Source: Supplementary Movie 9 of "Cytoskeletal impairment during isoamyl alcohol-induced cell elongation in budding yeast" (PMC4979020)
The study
The authors treat haploid Saccharomyces cerevisiae with isoamyl alcohol (IAA), a fusel alcohol already known to induce filamentous growth, and compare treated and untreated cells for microtubules, actin and the proteins that link them.

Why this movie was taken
It is one of a pair, with and without IAA, following Myo2, a class V myosin that moves along actin cables. Strain BY24051 carries GFP-tagged Myo2; the single grey channel is GFP fluorescence, brighter where there is more Myo2. Cells were pre-grown in liquid YPD for 16 h (with 0.25% IAA if treated), then filmed on YPD agar, with 1% IAA if treated. The supplementary legend says this movie is the IAA-treated one, but the main text's numbering of another pair suggests the order may be reversed, so the treatment is unsure. One panel, one frame every 2 min, printed clock 0 to 90 min. No scale is given for the movie.

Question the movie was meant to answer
Where is Myo2 in the living cell, and does its location change over time?

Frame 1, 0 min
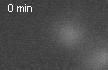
Budding yeast grows by sending secretory cargo to one place on its surface, and Myo2 is the motor that does the hauling. In other work, this two-headed class V myosin walks along formin-built actin cables toward the bud, carrying secretory vesicles, vacuole, peroxisomes and late Golgi, and it also draws microtubule ends budward through Kar9 to orient the spindle. Because cables converge on growth sites, Myo2 normally gathers at the incipient bud site, then at the small bud's tip, spreads as the bud enlarges, and returns to the mother–bud neck for cytokinesis. Its position therefore reports where the cell is directing growth. The movie asks whether that position shifts over 90 minutes, possibly under isoamyl alcohol, which could disturb the cables or the polarity cues, though the treatment here is uncertain.

At the start, Myo2-GFP shows no resolved cap or neck band: one cell probably accounts for the broad, weak glow near the centre, and another for the glow cut off at the lower right edge. That could mean Myo2 is dispersed in the cytoplasm, as expected in an unpolarized cell, but defocus would blur a compact cluster the same way. Cell outlines and buds cannot be seen, so cell-cycle stage remains open.

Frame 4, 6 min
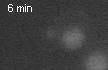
Myo2 now looks spread through a rounded body in both cells, rather than gathered into a cap, crescent or neck band. The central cell and its lower-right neighbour gain clearer edges together between 4 and 6 min while the background darkens, so a focus change is more likely than two cells redistributing the motor at once. The sharper view weakens the earlier possibility that defocus was hiding one bright cluster, though not a small one in another plane.

Even filling would fit motors that are mostly cargo-free or detached from cables, as in an unpolarized cell. Without outlines or scale, however, each body could also be a large bud filled with Myo2 beside a dimmer mother.

A faint small spot also appears just left of the central cell. It could be Myo2 concentrated at a small bud or growth site, or part of another cell coming into focus; its persistence will help decide.

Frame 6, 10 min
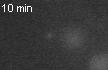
Myo2 appears to be held in a compact cluster beside the central cell. The faint spot seen at 6 min is still there at 8 and 10 min, and it tightens to a point, so it is a real structure rather than a flicker. A cluster lasting minutes fits Myo2 at a small bud tip or incipient bud site, where motors keep arriving along actin cables and are replaced as they leave. Without cell outlines, it could belong to the central cell or to an unseen neighbour, and a persistent aggregate is also possible.

The central cell's broad signal holds until 8 min, then drops sharply by 10 min, and its lower-right neighbour also dims. The spot stays visible and compact, so the focal plane has probably moved away from the bodies; bleaching should be more gradual. The spot gains no obvious brightness as the cell fades, which argues against Myo2 moving from the body into the cluster.

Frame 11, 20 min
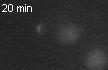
Myo2 now marks what is very probably a small bud growing from its tip. Over 10 min the point-like cluster brightens, elongates by 16 min, and opens by 18–20 min into a crescent whose convex side faces away from the central cell. That curvature fits Myo2 lining the cortex of an enlarging bud tip, and it makes an inert aggregate unlikely. Motors probably keep arriving along actin cables and releasing vesicles there, so new membrane and wall widen the very cap that receives them.

The whole field drifts, but the crescent also moves farther from the central cell's glow, mostly after 16 min, as expected if that cell is the mother and its bud is extending. Its outline and neck remain unseen, so parentage is still a guess. The central cell's glow recovers at 12 min, supporting a focus change behind its earlier dimming. The slightly weaker crescent at 20 min could reflect Myo2 spreading over more cortex, or focus.

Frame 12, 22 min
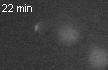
Myo2 stays focused at the same growth site, and its cap is now tighter: the crescent of 20 min has become a shorter, denser patch on the side facing away from the central cell. A faint arc runs from one end of the patch back toward that cell, with a slight glow inside it, probably the cortex and cytoplasm of a rounded body whose far pole carries the cap. This asymmetry fits actin cables still delivering motors to a narrow tip, so growth there is probably still apical. It weakens the 20 min suggestion that Myo2 was spreading over more cortex, although focus or a slight tilt could also shorten the crescent.

The cap and the central cell shift together, leaving their spacing about the same, so these two minutes show no measurable extension. The rounded body may be the central cell's bud or a separate cell with its own polarized pole. The whole field is brighter, so the cap's brightness cannot be read as Myo2 gain.

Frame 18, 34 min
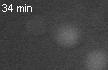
The bud keeps extending while its tip-focused Myo2 breaks up. Until 26 min the motor still lines the pole, and by 28 min the cap lies about a fifth farther from the central cell's centre than at 22 min. This fits apical growth, with vesicles still delivered along actin cables, although a separate cell's pole could advance the same way.

From 28 min the cap thins while a faint glow fills the rounded body behind it. By 30 min it is diffuse, at 32 min a small spot returns near the pole, and at 34 min only a broad, weak glow remains. The body's far edge nevertheless keeps advancing through 34 min, so growth does not stop with the cap, and the body is now nearly as broad as it is long. In other work, buds pass from apical to isotropic growth as cables redistribute within the bud (PMC4951512), which could spread Myo2 this way. The returning spot argues against a clean switch. Defocus could hide a surviving cap, although the central cell's glow keeps its width.

The 22 min tightening was probably fluctuation: the crescent was long again at 24 min.

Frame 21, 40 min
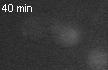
The bud goes on enlarging although Myo2's broad cap does not re-form, so its growth no longer seems to depend on one strong tip focus. Its far pole moves farther from the central cell between 36 and 40 min, and its faintly filled body, averaged over 34–38 min, is about a quarter longer and a fifth wider than around 30 min. That fits growth spread over more of the bud's surface, with only a little delivery left at the tip.

One small, sharp spot appears at the far pole at 36 min, is lost at 38 min and is at most a trace at 40 min. That sharpness suggests the pole was near focus at 36 min, so a full crescent there should have been visible, which strengthens the case for real cap loss. The spot could be a small remnant cluster that forms and disperses, fed by a few actin cables, or a steady one passing through focus. No neck band is resolved, so nothing yet shows Myo2 moving to a division site.

The central cell dims along with its neighbour and the background by 40 min, so this is not evidence of Myo2 loss. Its glow also becomes lopsided, with a weak extension pointing obliquely to the bud's side; an overlapping body, a vacuole excluding Myo2 or a tilt could explain this single frame.

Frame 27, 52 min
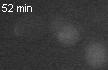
Myo2 keeps returning to the same far pole, so the bud has kept its polarity even though the motor there is sparse. A small sharp cluster shows at 42 min, blurs, reappears at 48 min with a faint skirt along the cortex, and blurs again. At 52 min a thin, weak crescent lines the pole, convex away from the central cell. A broad cap can therefore still form, so the loss of tip delivery was partial, or focus hid some of it. The spot's return about every 6 min leaves focus shifts as likely as true assembly and dispersal.

The bud's extension now stops. The pole moves outward until about 46 min, at much the same pace as over the previous half hour, then stays at the same distance from the central cell through 52 min. The bud is by now longer than the central cell's glow is wide. A halt in outward growth while weak polar Myo2 persists suggests that the remaining vesicle delivery adds little length; tilt could hide a little more.

The central cell's glow is nearly round again from 42 min, so its lopsidedness was not lasting, although a weak oblique extension recurs at 50–52 min. No neck band is resolved.

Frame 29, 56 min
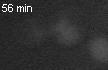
Myo2 lines the bud's far pole once more and then leaves it, with signal building up at the opposite end. At 54 min the crescent is longer and fuller than at 52 min, so the bud was still directing cargo to its tip. Its distance from the central cell barely changes, so no further extension is measurable. At 56 min the far-pole signal drops to about a third, while the half of the bud nearer the central cell becomes almost twice as bright. Defocus alone would blur the cap in place; brightening of the other end fits motors being released from the tip and redirected toward the base, although the central cell also dims and focus may contribute. The haze is still too diffuse to be called a neck band.

Between 52 and 54 min the bud and the central cell's neighbour turn together around the central cell by several degrees, so the whole group was probably nudged rather than the bud bending. The central cell's extension brightens over the same step, and by 56 min it is a distinct lobe nearly as bright as the cell, pointing obliquely to the line joining cell and bud. A tilt, or a body overlapping the cell, now explains this more simply than Myo2 filling a second bud.

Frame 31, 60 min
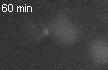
Myo2 has probably switched from the bud's tip to the mother–bud neck, as budding yeast does when it redirects secretion from growth to division. At 58 min a compact cluster appears between the bud's faint haze and the central cell, and it is brighter at 60 min while no crescent lines the far pole. It sits on the edge of the bud that stayed in place while the opposite pole grew outward, and close to where the first spot appeared at 6–10 min, as expected if a bud's birthplace becomes its neck. It is first a short bar lying across the line joining the two bodies, as a neck seen side-on might be, then rounder. In other work, actin repolarizes to the neck as cells exit mitosis, and Myo2 delivers membrane and septum-building cargo around the time the contractile ring constricts (PMC4951512).

This makes real tip loss at 56 min more likely than defocus. It supports a mother on the central cell's side, but a gap separates the cluster from that cell's bright glow, so the mother could be a dimmer body there. A new bud site beside the neck, or a cargo cluster, remains possible; membrane closure cannot be seen. The central cell's lobe blends into a broad oval, weakening the second-bud reading.

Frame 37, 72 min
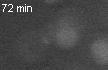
Myo2 at the presumed neck declines but does not disappear, as expected when secretion for division winds down. The cluster stays compact to 62 min, spreads into a weaker short bar across the mother–bud line at 64 min, and from 66 to 72 min remains a faint patch about half as bright as at 60 min. No crescent rebuilds on the bud's far pole. Because the central cell and its neighbour stay bright, bleaching is unlikely; a tilt of this thin site out of focus remains possible. Several minutes of neck enrichment followed by decline fits cytokinesis and septum building in other work.

Between 70 and 72 min the patch swings about 20 degrees around the central cell, and the bud's haze swings by about as much in the same sense. The neighbour turns the same way by only about a third as much, so something probably nudged the group and the bud moved farthest. A daughter hinging at a weakening neck on the central cell would leave the neck nearly in place, so the shared swing fits better with bud and neck turning as one unit, perhaps together with an unseen mother. Separation is not visible.

The central cell's lobe fades by 72 min, further weakening the second-bud reading.

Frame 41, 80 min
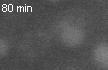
Myo2 lingers at the presumed division site for a few more minutes, then disperses, leaving no resolved cluster. The patch that swung with the bud at 72 min keeps its new position relative to the central cell and is clearest at 74 min, so the shift was lasting rather than flicker. It still lies between that cell and the faint haze of the probable daughter, so it moved as the neck of a turning bud would, but this does not show separation. The patch weakens at 76 min and is lost in diffuse signal by 78–80 min while the central cell stays bright, so focus or real loss is likelier than bleaching. Loss would fit the end of septum delivery, when cables no longer converge there; no new bud-site cap is resolved.

The central cell's dim lobe returns from 74 min, so its fading at 72 min was not lasting, and a second bud or overlapping cell remains possible. A separate bright glow appears abruptly beyond the daughter's haze at 80 min. The field's shift over those two minutes is much too small to bring it in, so it is probably a loose cell or particle arriving, not newly made Myo2.

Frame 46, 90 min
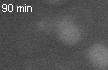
Myo2 gathers again beside the central cell after its signal faded at 78–80 min. A sharp cluster appears at 84 min, holds through 86 min, and by 88–90 min is a weaker, more diffuse patch while the central cell stays bright. It lies about a quarter farther from the central cell than the 74 min patch did, on the daughter's near side. That offset leans toward a new polarity site rather than the old neck resuming delivery: in other work both mother and daughter of a haploid bud next to their last division site (PMC7328677). In the companion Myo2 movie a compact cluster likewise appears beside the old division site after the neck band has gone, and there it grows out as a bud. Here no growing cap follows within the movie, so late septum delivery, or a cluster that focus had hidden, remains possible.

Between 84 and 90 min the cluster slides alongside the central cell by about a third of its width, much more than the neighbour turns, perhaps as the daughter turns further or the cluster moves along the cortex. Separation remains unseen.

Over 90 minutes, Myo2's location clearly changes: a fluctuating tip cap gives way to a cluster probably at the neck, then to a brief one nearby. Whether isoamyl alcohol affects this cannot be judged here.

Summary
Budding yeast direct growth by having Myo2 carry secretory vesicles along actin cables to a chosen patch of cortex. In other work Myo2 marks the bud tip, spreads as the bud enlarges, then moves to the mother–bud neck for division. Here, one site beside the central cell probably follows that course. A faint cluster appears by 6 min, opens into a cortical crescent by 18–20 min and lines the far pole until 26 min while that pole moves outward. The cap breaks up from 28 to 34 min but returns weakly and intermittently until 54 min. The bud keeps growing through this loss: its pole moves away from the central cell steadily from 16 to about 46 min, doubling its distance, and its body also widens, which suggests growth spread beyond the tip. Extension then stops. At 56 min signal falls at the far pole and rises in the near half, and at 58–60 min a compact cluster forms at the bud's near edge, probably the neck. It falls to about half by 66 min, persists faintly to 76 min and is lost by 80 min. A new cluster shows at 84–86 min, slightly farther out. Focus shifts confuse some of these changes, and cell walls, the septum and separation are never visible.

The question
The movie answers partly. Myo2 concentrates at discrete sites, and their location changes: a spot beside the central cell (6–10 min), a crescent on the pole facing away from it (18–26 min, intermittently to 54 min), then a cluster between that body and the central cell (58–76 min), and a later one nearby (84–86 min). The 20 and 60 min frames show the contrast best. The central cell and its neighbour keep only broad signal throughout. "Bud tip" and "neck" are inferences, but the companion Myo2 movie, where cell bodies are visible, supports them: its cap stays at the bud tip until about 48 min and a band lies at the neck from 52 to 80 min. Both movies show tip-to-neck relocation in a single bud, and it is uncertain which was treated, so they say nothing reliable about isoamyl alcohol.

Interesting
First, the bud keeps extending at nearly the same pace after its bright cap breaks up, and stops only about 12 min before the neck cluster appears (growth fairly sure, cause low). Growth may have become isotropic, or sparse tip delivery may suffice. The weak polar signal recurs about every 6 min from 36 to 54 min, which could be polarity fluctuation or focus drift. Fast z-stacks with a cell-wall stain, Cdc42-activity and actin-cable reporters would separate these.

Second, at 70–72 min the bud and the neck cluster swing about 20 degrees together around the central cell, while the neighbour turns only slightly in the same sense. The group was probably disturbed and bud and neck turned as one unit, rather than the daughter hinging at a digested septum (swing fairly sure, cause low). The 84 min cluster lies farther out, and in the companion movie a comparable late cluster becomes a new bud. Brightfield imaging with a Myo1 ring marker, a septin marker and a chitin stain would distinguish old neck from new bud site.

Third, the central cell and its neighbour stay broadly bright for 90 min without a resolved cap, and the bud becomes longer than the central cell's glow is wide, with a gap between that glow and the neck cluster. The glow may be only the bright core of a larger mother, or an out-of-focus, autofluorescent or dead cell lying over a dimmer mother (pattern fairly sure, cause low). An untagged control, a viability dye and z-stacks would test this.

